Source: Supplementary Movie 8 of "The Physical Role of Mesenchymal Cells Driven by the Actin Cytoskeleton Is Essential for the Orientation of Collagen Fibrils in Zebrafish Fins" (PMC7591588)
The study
The authors use actinotrichia, the thick, straight, unbranched collagen fibrils of the fish fin tip, to study how cells and collagen fibres interact. They image larval fins by fluorescence and electron microscopy, and culture fin cells together with isolated actinotrichia.

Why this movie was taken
It follows one living mesenchymal cell near two actinotrichia fibrils in a dish. Cells and fibrils came from median fin folds of 3-day-old transgenic zebrafish larvae and were cultured on Matrigel-coated glass, with no drug treatment mentioned. Magenta is Lifeact-mCherry, which labels F-actin and is expressed in the mesenchymal cell; green is And1-GFP (full-length Actinodin1), which labels the actinotrichia. Where the two overlap, the image looks pale or white. Single panel, a 3D rendering of confocal stacks (z depth 16 µm) with a background grid; 110 time points, 6 min apart, about 11 h. No clock is printed. Scale bar 10 µm.

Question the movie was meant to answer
How do the cell and the two fibrils behave over time, in shape, position and orientation?

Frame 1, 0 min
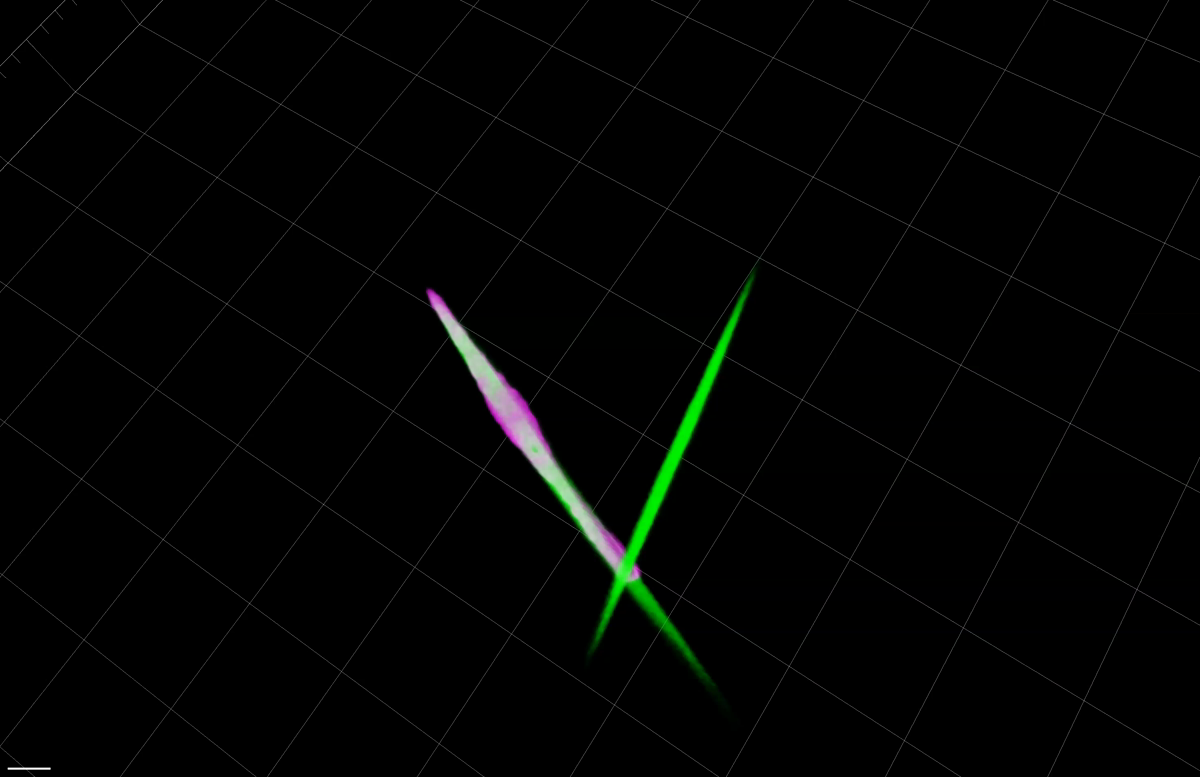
This is a stripped-down fin fold: one mesenchymal cell, two actinotrichia and a Matrigel-coated surface. In the larval fin, actinotrichia are stiff collagen rods, with Actinodin as a structural component, that fan toward the margin. They support the fold, and mesenchymal cells migrate along them. Traffic probably runs both ways, with the fibrils guiding the cells while actomyosin pulling through adhesions loads the fibrils. With neighbouring cells and epidermis gone, the culture asks whether one cell merely follows the rods or can also move and reorient them.

At the start the cell has already committed to one fibril. Its Lifeact-labelled body is drawn out into a spindle roughly 80 µm long, co-aligned with the And1-GFP rod over most of its length, with a slight central swelling that probably holds the nucleus. I see no broad lamellipodium spread over the Matrigel, so the cell seems to prefer the fibril, as in contact guidance. One tapered end reaches about the fibril's tip, while the other stops where the second fibril crosses at about 60°, leaving the rest of its own fibril bare. The second fibril carries no cell along its length. That cell end could be touching it, although a projected view cannot prove contact. Both rods are straight, with no sign yet of bending under load.

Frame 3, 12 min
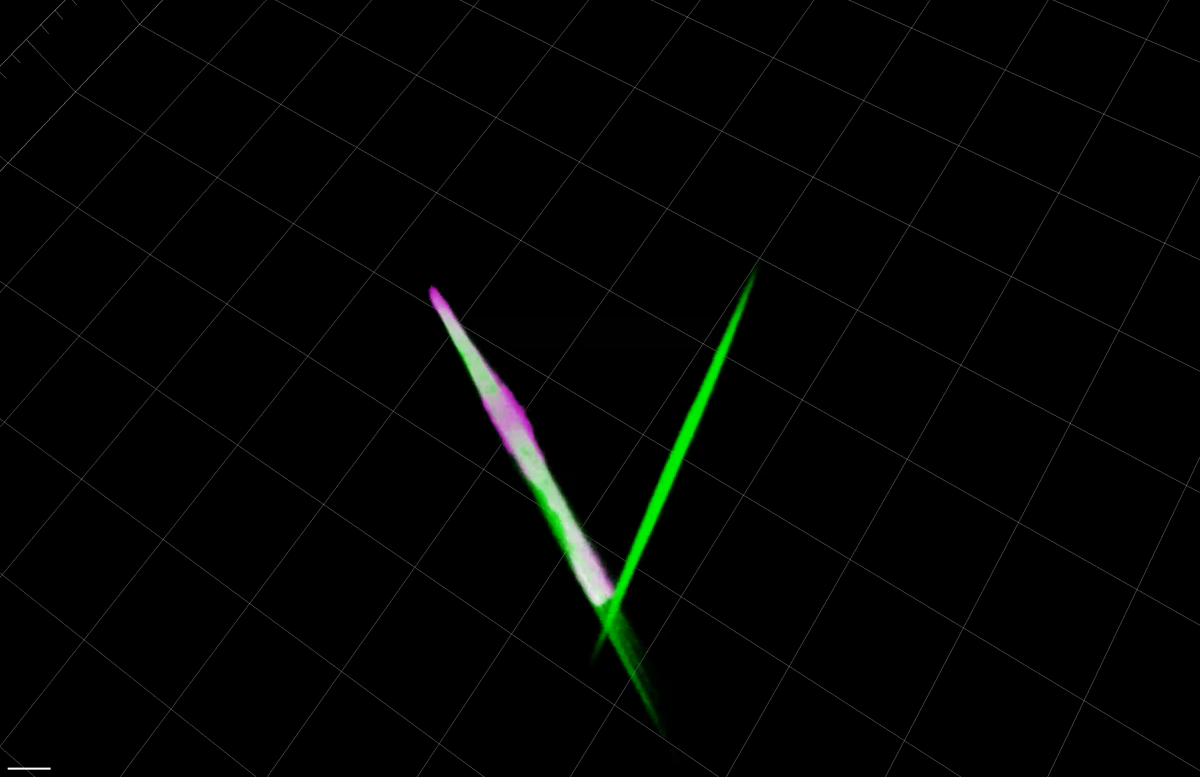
The cell-bearing actinotrichium is swinging as a stiff lever, carrying the cell with it. It pivots near its cell-covered tip, which barely moves. The bare end sweeps roughly 15 µm in projection, mostly in the first 6 min, narrowing the angle between the fibrils from about 60° to 52°. The second fibril stays put, so stage drift cannot explain this. It is probably better anchored in the Matrigel.

The cell keeps its roughly 80 µm spindle, so gross shortening is not driving the turn. Its end near the crossing looks blunter and overlaps And1-GFP more strongly, but the bare rod just beyond it is doubled in the same frame. Both probably record movement during stack acquisition, not F-actin build-up or fibril splitting. Actomyosin traction against the Matrigel or the second fibril could supply the torque, but a loosely held rod might also swing passively. The cell end now stops just short of the crossing, which has slid along the second fibril, so a fixed grip there looks unlikely.

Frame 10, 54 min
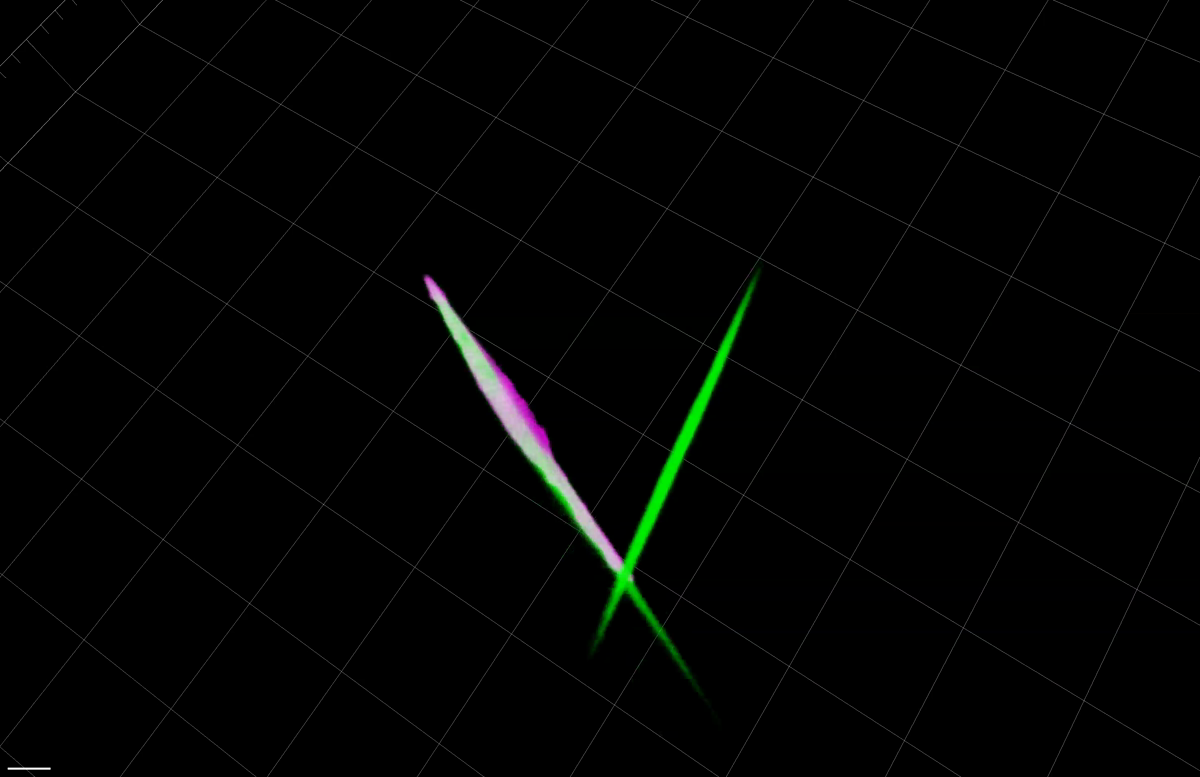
The actinotrichium carrying the cell now swings back the other way. The earlier turn was therefore one phase of a back-and-forth movement, not steady alignment. Its bare end moves roughly 10 µm outward, reopening the inter-fibril angle from about 52° to 57°. Most of this happens by 36 min, followed by a near-pause and a small further shift. The second fibril stays almost fixed, so the crossing slides about 10 µm along it.

The cell keeps its roughly 80 µm spindle, and its tapered end moves with the rod to meet the crossing. It could be gripping the second fibril there, with actomyosin drawing the rods along each other, but overlap in a projection does not prove adhesion. Passive recoil or fluid-driven swinging also remains possible.

The cell-covered edge looks slightly bowed, but cell thickness could explain this without fibril bending.

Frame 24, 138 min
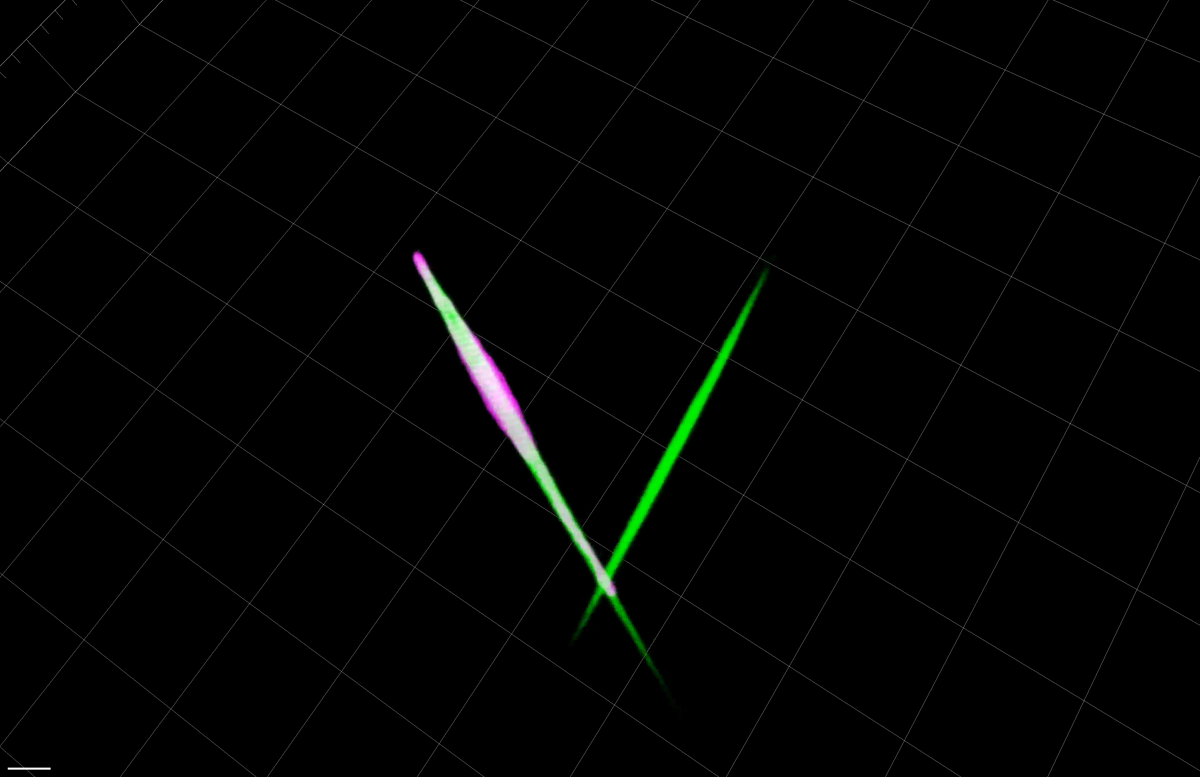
The cell now extends along its actinotrichium, then moves back together with it, and the second fibril moves clearly for the first time. By 84 min the tapered end near the crossing has advanced about 10 µm past it, stretching the cell from about 84 to 94 µm or slightly more. Its rod meanwhile swings a little inward, narrowing the inter-fibril angle from about 57° to 55°, and to 53° by 126 min.

Between 84 and 126 min the end returns to the crossing, yet the cell loses only 1–2 µm of length. Its opposite, Lifeact-rich tip, its swelling and the tip of its rod all shift 6–7 µm the same way, away from the crossing. The cell and its rod therefore slide past the second fibril as one unit, with little retraction of the process. Traction by the cell on the Matrigel could haul both, although a passive slide of the loaded rod would look similar.

Between 126 and 138 min the second fibril turns about 5°, reopening the angle to about 57°. Its short end moves most, beside the cell tip. This fits a cell adhering to both rods and pulling through actomyosin, although pushing at the crossing or passive drift could also do it. The second fibril's suggested anchorage is therefore not rigid. Both rods remain straight, so the forces seen here reorient them rather than visibly bend them.

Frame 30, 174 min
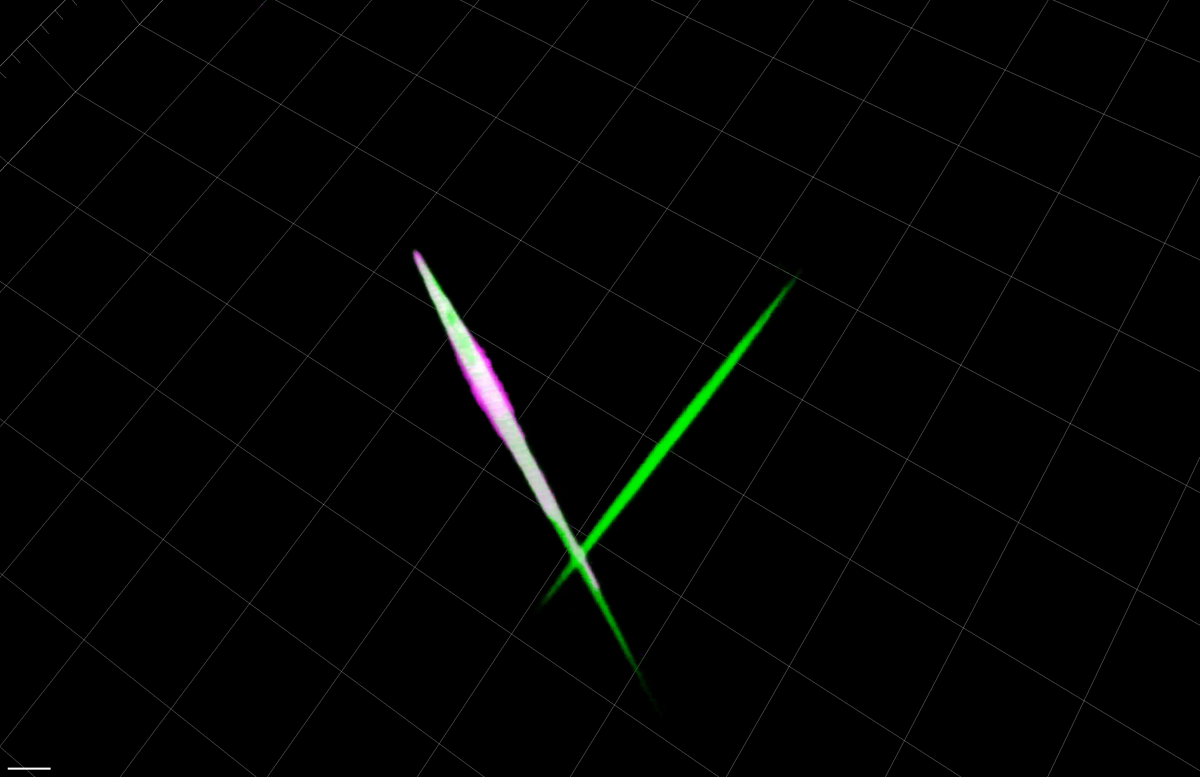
The second actinotrichium continues the turn that began before 138 min, now as a sustained rotation of about 10° in the same direction. The angle between the fibrils opens from about 57° to 65°. It turns gradually, pauses around 162–168 min, then moves another 4–5° in the last interval. Its short end travels about 12 µm and its long end about 7 µm the opposite way, so it turns as a lever near its middle.

The crossing slides about 8 µm toward the cell body, while the cell's slender end hardly advances, so that end now lies about 10 µm past the crossing. The thicker part of the cell extends roughly 15 µm toward the crossing, although the central swelling stays almost in place, suggesting redistribution of cytoplasm more than whole-cell migration. Together, these changes favour actomyosin drawing the second rod inward through adhesion at the crossing, but they do not show that adhesion. The cell-bearing rod turns only about 2°, and both rods stay straight.

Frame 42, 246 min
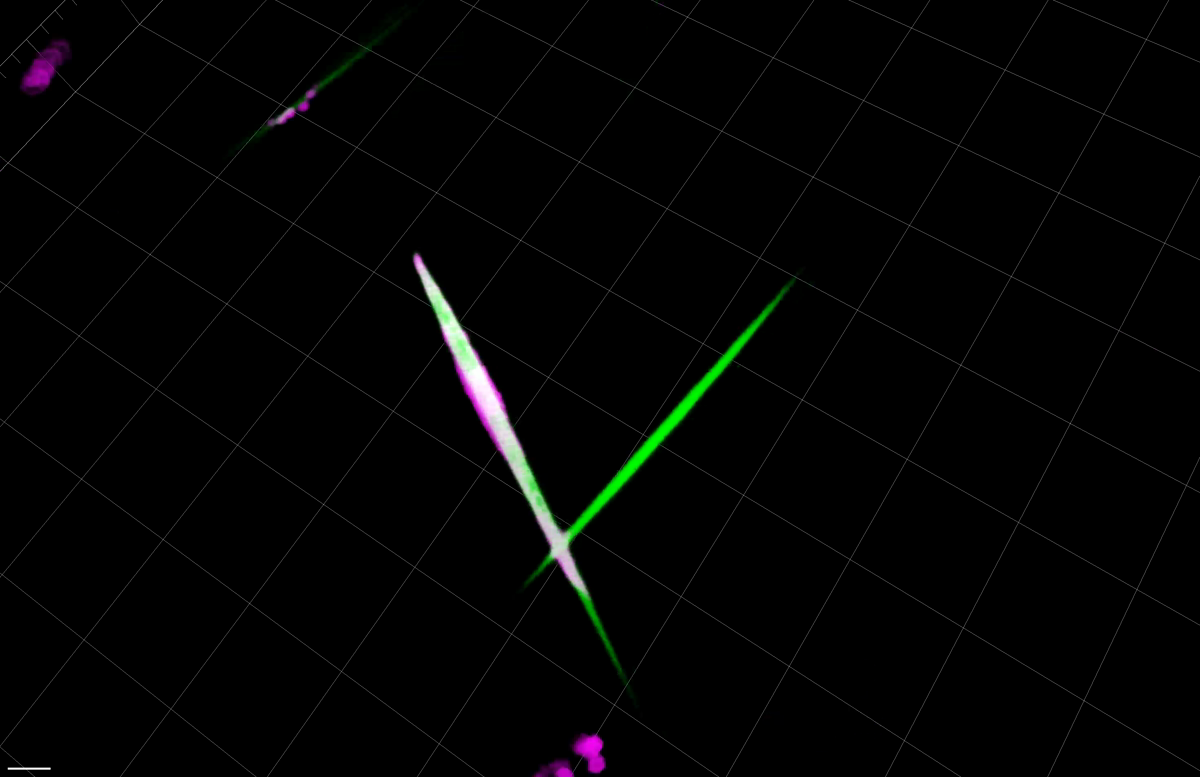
The cell consolidates its hold across the crossing, while the second actinotrichium turns further and then partly turns back. A thicker, Lifeact-bearing front, which lay short of the crossing at 174 min, passes it by about 198 min and fills most of the thin leading process by 222 min. The process tip lies about 9 µm past the crossing at first, 16–17 µm by 222 min and 13–14 µm by 246 min. Most of that gain comes from the crossing, which slides about 7 µm toward the cell body and then about 2 µm back. The tip itself advances only about 2 µm, and the cell's length and swelling hardly change. This supports cytoplasm and F-actin moving into an existing process while the second fibril is drawn inward along the first, not whole-cell migration.

As this front advances, the inter-fibril angle opens from about 65° to 72°, then closes to 67° by 246 min. Lifeact signal now flares slightly onto the second fibril at the crossing, the best sign yet of adhesion there, though overlap in projection could mimic it. Alternating grip, pull and release could explain the reversal. Loose Lifeact-positive fragments and another fibril come and go nearby, so fluid motion remains a possible contributor. Both rods stay straight.

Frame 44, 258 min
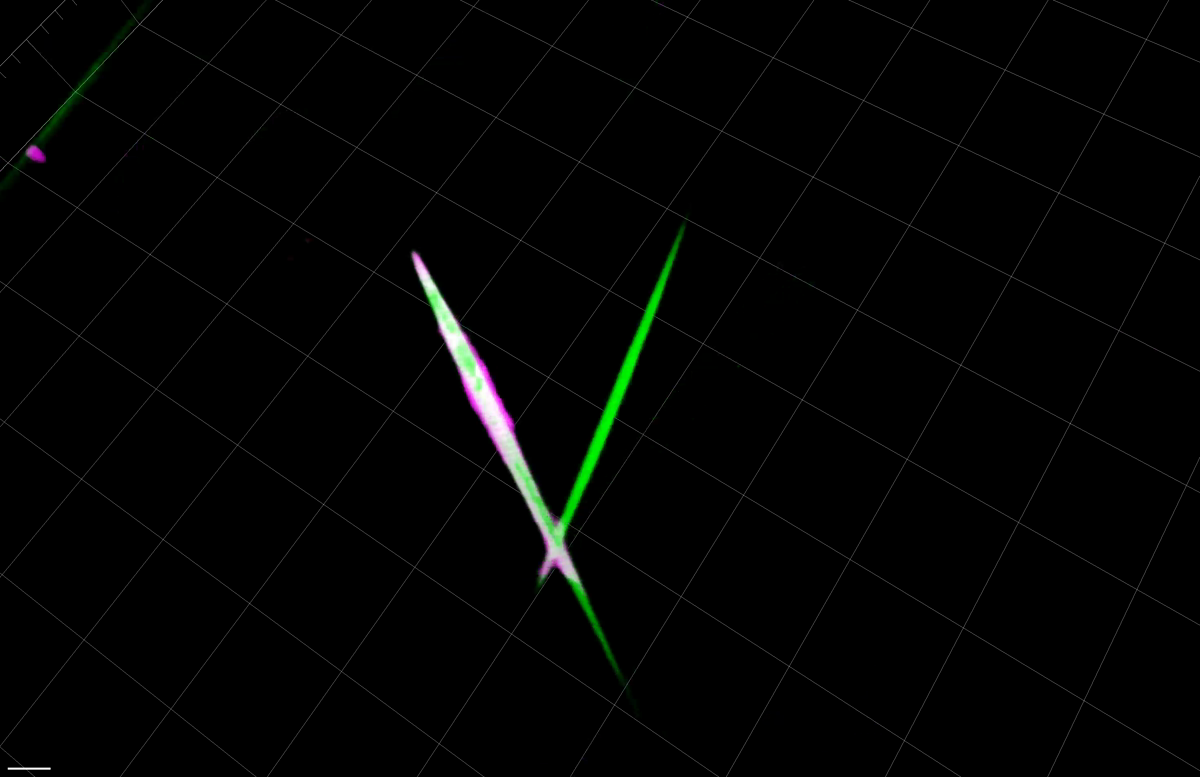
The cell now branches onto the second actinotrichium and appears to fold it toward its own. By 252 min, the slight Lifeact flare has become a short process along the second fibril's short arm, while that fibril has turned only about 3°. By 258 min, the process covers most of that arm, with a concave Lifeact-bearing web between it and the original leading process. The second fibril has meanwhile swung a further 16° or so, narrowing the angle from about 67° to 48°.

The crossing barely moves, so the rod now hinges there, its far end sweeping 25–30 µm. Earlier it turned near its middle. Spreading before the fast turn suggests that adhesion forms first and actomyosin contraction across the web then closes the angle. The cell's original end shifts by only 1–2 µm, so shortening of the whole cell is not needed.

Flow is the main rival explanation. In the same 6 min a loose fibril fragment carrying Lifeact-positive material travels about 24 µm, in roughly the same direction as the second fibril's free end. The steady cell-bearing rod, the fixed hinge and the branch formed beforehand favour active pulling, but a current swinging a rod that the cell holds at one point could add to it. Both rods remain straight.

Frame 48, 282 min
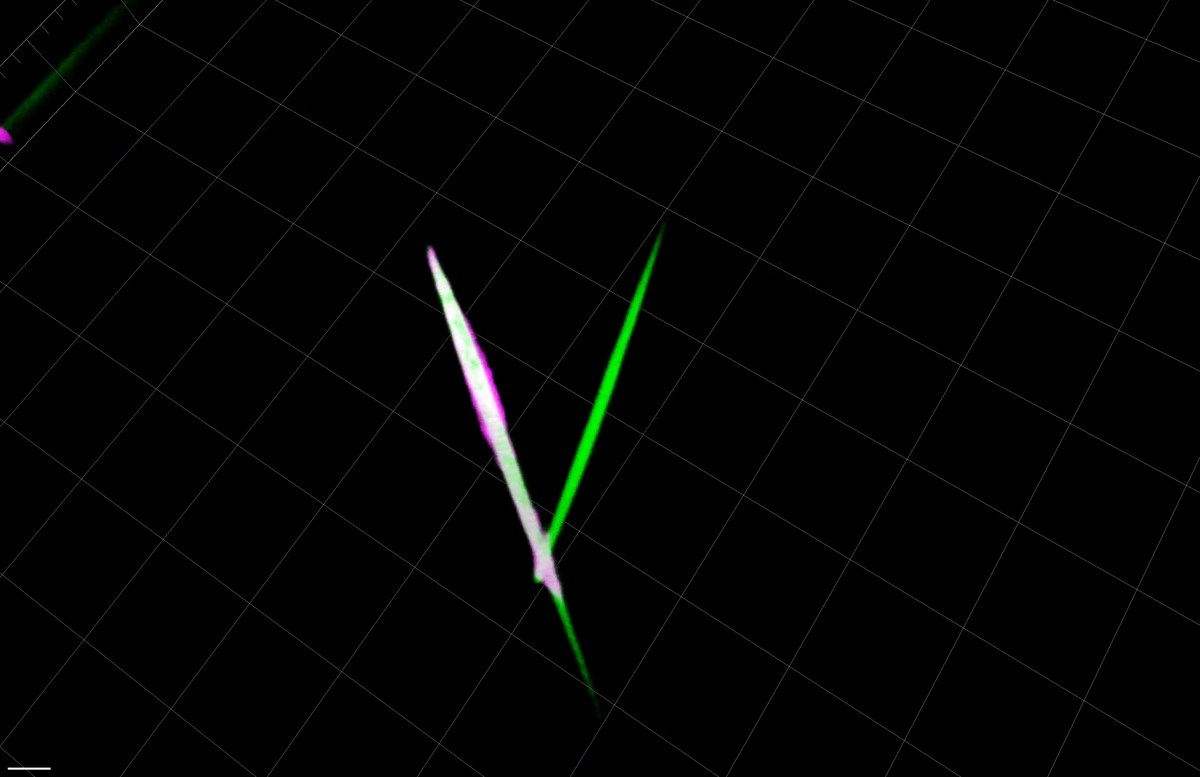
The cell keeps drawing the two actinotrichia together, but more slowly, and now its own rod does most of the turning. The angle closes steadily from about 48° to 39°, with the cell-bearing rod rotating about 6° and the second only 2–3°. Loose material far away shifts mainly before 270 min while closure continues, which weakens fluid drift as an explanation.

The branch is short-lived. At 264 min its Lifeact-bearing tip covers the short arm and seems to overshoot the fibril's end. By 270 min it has retracted, exposing an And1-GFP stub and leaving an actin-rich knob with a small side protrusion at the crossing. This smooths into the leading process by 282 min.

The crossing slides to within about 5 µm of the second fibril's end, so the hinge is not a fixed grip. The cell stays about 85 µm long, suggesting that local actomyosin contraction and adhesion remodelling at the crossing, rather than whole-cell shortening, close the angle. Both rods remain straight.

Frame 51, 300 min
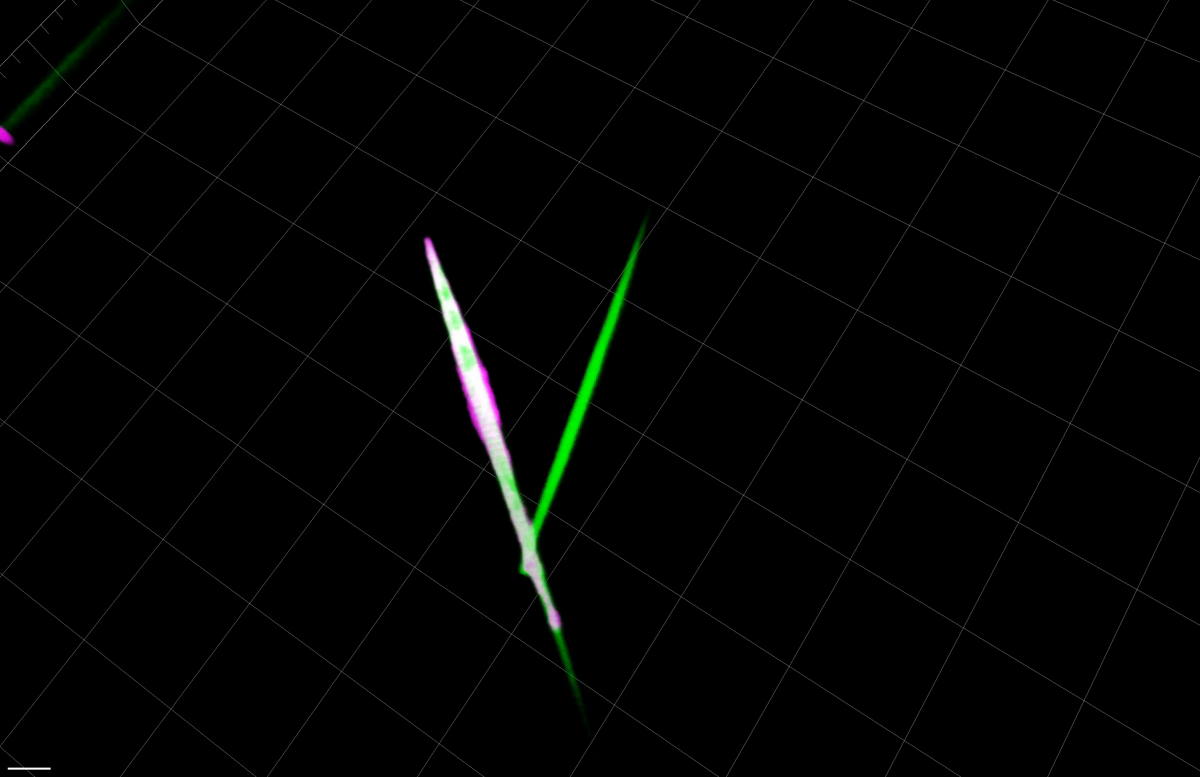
The cell sends its leading process farther along its own actinotrichium, while the closing of the fibrils proves reversible. By 288 min the inter-fibril angle has reopened from about 39° to 44°, with the cell's length almost unchanged. It then narrows to about 41° and 37° as the process extends. Over those last 12 min the process goes from about 12 to 20 µm past the crossing, stretching the cell from roughly 85 to 94 µm.

The broad actin-rich wedge at the crossing thins into a slender process with a Lifeact-bearing knob at its tip, probably a protrusive or adhesive end. The central swelling hardly shifts, so this again looks like process extension and redistribution of cell material, not whole-cell migration.

The crossing stays close to the same place on both rods, including the second fibril's exposed stub, so the hinge holds better than before. Brief slackening followed by renewed actomyosin pulling there could explain the reversal, but passive swinging remains possible. Both rods remain straight.

